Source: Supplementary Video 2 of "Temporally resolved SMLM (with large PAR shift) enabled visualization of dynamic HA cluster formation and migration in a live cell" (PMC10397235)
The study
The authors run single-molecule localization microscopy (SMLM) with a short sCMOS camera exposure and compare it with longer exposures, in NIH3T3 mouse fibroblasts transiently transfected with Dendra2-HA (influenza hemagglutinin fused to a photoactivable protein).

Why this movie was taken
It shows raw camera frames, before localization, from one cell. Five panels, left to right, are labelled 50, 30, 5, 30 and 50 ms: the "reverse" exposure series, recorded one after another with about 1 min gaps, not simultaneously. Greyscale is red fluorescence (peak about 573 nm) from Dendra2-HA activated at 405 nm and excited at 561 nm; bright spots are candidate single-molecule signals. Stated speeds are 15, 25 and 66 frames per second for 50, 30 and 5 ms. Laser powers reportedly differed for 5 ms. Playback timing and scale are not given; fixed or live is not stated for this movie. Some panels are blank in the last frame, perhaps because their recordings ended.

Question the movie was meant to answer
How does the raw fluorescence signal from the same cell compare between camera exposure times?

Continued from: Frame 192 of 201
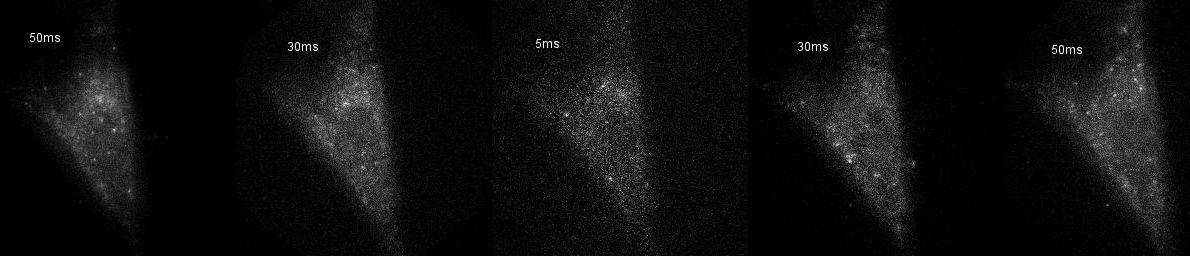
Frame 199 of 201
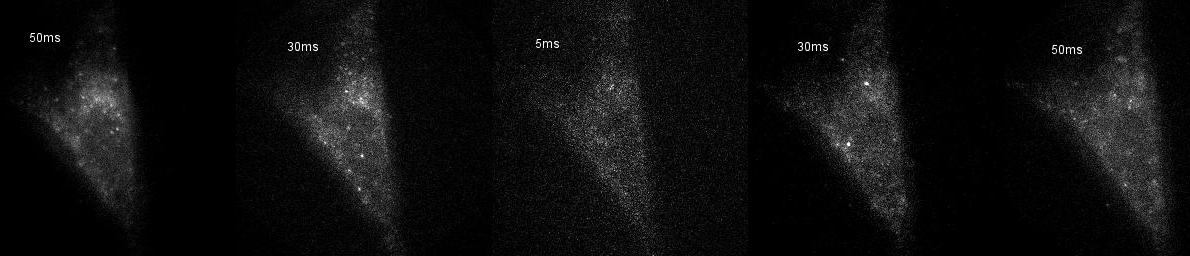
Dendra2-HA in the second 30 ms recording pairs a persistent site on the slanting margin with abrupt new emitters. The persistent site is lit at the same place in every frame. A far brighter emitter lights just inside it at the end while the first still glows faintly, so a single hopping molecule cannot explain both. The irregular group below keeps switching between two close positions before fading, again as neighbouring emitters would. In the broad part, another emitter lights late, brightens and stays put, favouring anchored, clustered or fixed HA.

A round, halo-like patch appears briefly over the dim area. An emitter above or below focus would look like this, modestly supporting HA membrane over or under the nucleus.

In the first 30 ms recording, the perinuclear cap crowds again and emitters light below it. At 5 ms, the two clear emitters are lost at once, and one later relights faintly at the same place. In the second 50 ms recording, an irregular group near the straight edge flares for two frames and then fades to haze, as several unresolved neighbours emitting together would. The cell outline is unchanged.

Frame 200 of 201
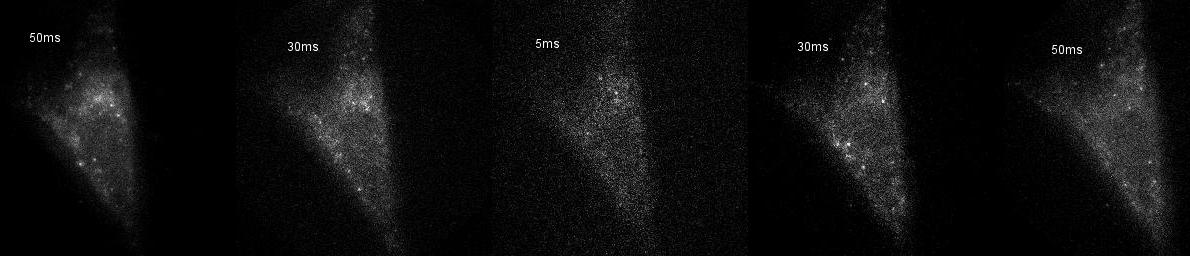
Dendra2-HA switches emitters over a single frame step, mostly by losing some sites and lighting others nearby. At 5 ms, the elongated cap spot disappears and a compact one stands out just beside it, with a second higher in the cap and a third near the slanting margin. The nearby replacement could be a molecule that moved, but independent blinking in an HA-rich region is simpler, especially as distant sites light in the same step.

In the second 30 ms recording, the very bright margin emitter stays lit, slightly dimmer, as others brighten into a tight row with it, and the bright emitter in the broad part fades in place. The row again suggests several HA molecules within one short stretch of margin.

In the first 30 ms recording, the emitter over the dim area is lost while one below it stays put. Compact emitters rise from the haze in the second 50 ms recording, so its quiet spell was temporary. The cell outline is unchanged.

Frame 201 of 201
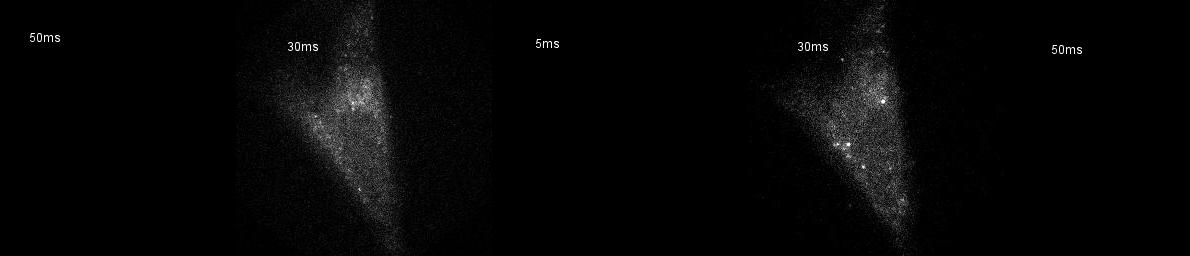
Dendra2-HA is still switching in the two 30 ms recordings, the only ones that carry signal here. In both 50 ms recordings and the 5 ms one, spots, cellular glow and camera grain all vanish together. Bleaching could not do that in one step, so these recordings probably ended, and the blank panels say nothing about the cell.

In the second 30 ms recording, an emitter near the straight edge brightens in place and one above it is lost. The group on the slanting margin stays lit at nearly the same sites, although its relative brightness changes. In the first 30 ms recording, the low margin emitter persists, and compact spots remain on the perinuclear cap's inner border. This again favours slow or immobile HA in dense patches, with individual molecules blinking or bleaching, but does not show whether the cell is fixed. The visible cell outlines are unchanged.

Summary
NIH3T3 fibroblasts make HA-Dendra2 as a membrane glycoprotein. Light at 405 nm converts a few molecules at a time, and each emits under 561 nm until it blinks off or bleaches. Times are given as frames. If these are consecutive camera frames, 200 frames span roughly 13, 8 and 3 s at 50, 30 and 5 ms.

From frame 1 to frame 200, emitters turned over continuously, most standing out for a single frame. Their number fell by about 40% in the first 50 ms recording, mostly between frames 80 and 120, and showed no steady trend in the 30 ms and later 50 ms recordings. In the first 30 ms recording, a cap beside the dim, probably nuclear area flared repeatedly (frames 56, 83, 109, 199), while slanting-margin sites relit in place (frames 40, 158). In the second 30 ms recording, the straight-edge patch flared through frames 65–158 and margin bursts dominated near frames 102 and 192–201. The longest-lived emitters stayed put for 10–20 frames, which suggests slow, clustered or immobilized HA; fast molecules would escape this test. The cell outline stayed constant within each recording. At frame 201 three panels are blank, probably because those recordings ended.

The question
The movie answers this partly. At 50 and 30 ms, Dendra2-HA gives many spots above a strong cellular glow (frames 1, 40, 158). At 5 ms, glow and most dim emitters sink into grain, and only about half to two-thirds as many emitters stand out per frame, but the brightest are still sharp (frames 102, 158, 171). The same cell and similar regions are recognizable throughout, and the repeated 30 and 50 ms recordings still hold many emitters, so photobleaching alone does not explain the sparse 5 ms signal. Different molecules emit in each sequential recording, laser power reportedly differed, and display scaling is unknown. Photon counts, localization precision and motion blur therefore cannot be compared from these frames.

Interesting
First, the perinuclear cap is brighter than the dim area in all five recordings, but less so each time: about 1.6-fold in the first and 1.25-fold in the last. Bleaching of an internal pool, a focus shift or movement of HA could each do this. Sharp emitters do not always follow the glow: in the first 50 ms recording they are as dense over the dim area as in the cap. The cap could be HA in Golgi or ER, or thicker cytoplasm or folded membrane. I am fairly confident of the enrichment, but not of the compartment. Golgi and ER markers, a surface-HA antibody and a volume marker would separate these.

Second, emitters return to the same place within three frames about 10–17 times more often than expected if nearby positions were chosen by chance, but only about 1.4–1.9 times after more than 40 frames. Most quick returns are therefore probably one molecule blinking; in fixed cells, Dendra2-actin dark states last about 85 ms on average (PMC4051587). Sites with two neighbours on together (frames 40, 62) or long reuse may be HA clusters. I am moderately confident that some sites hold several molecules. Blink-corrected cluster analysis with a monomeric Dendra2 control, plus live and fixed tracking, would test this.

Third, spots beyond the straight edge flash, persist or recur (frames 9, 82–101, 102–118, 192). HA could have been shed in vesicles or left on the coverslip, but contamination is equally plausible, so my confidence is low. Untransfected controls, 405 nm dependence, and membrane and HA labelling would test it.

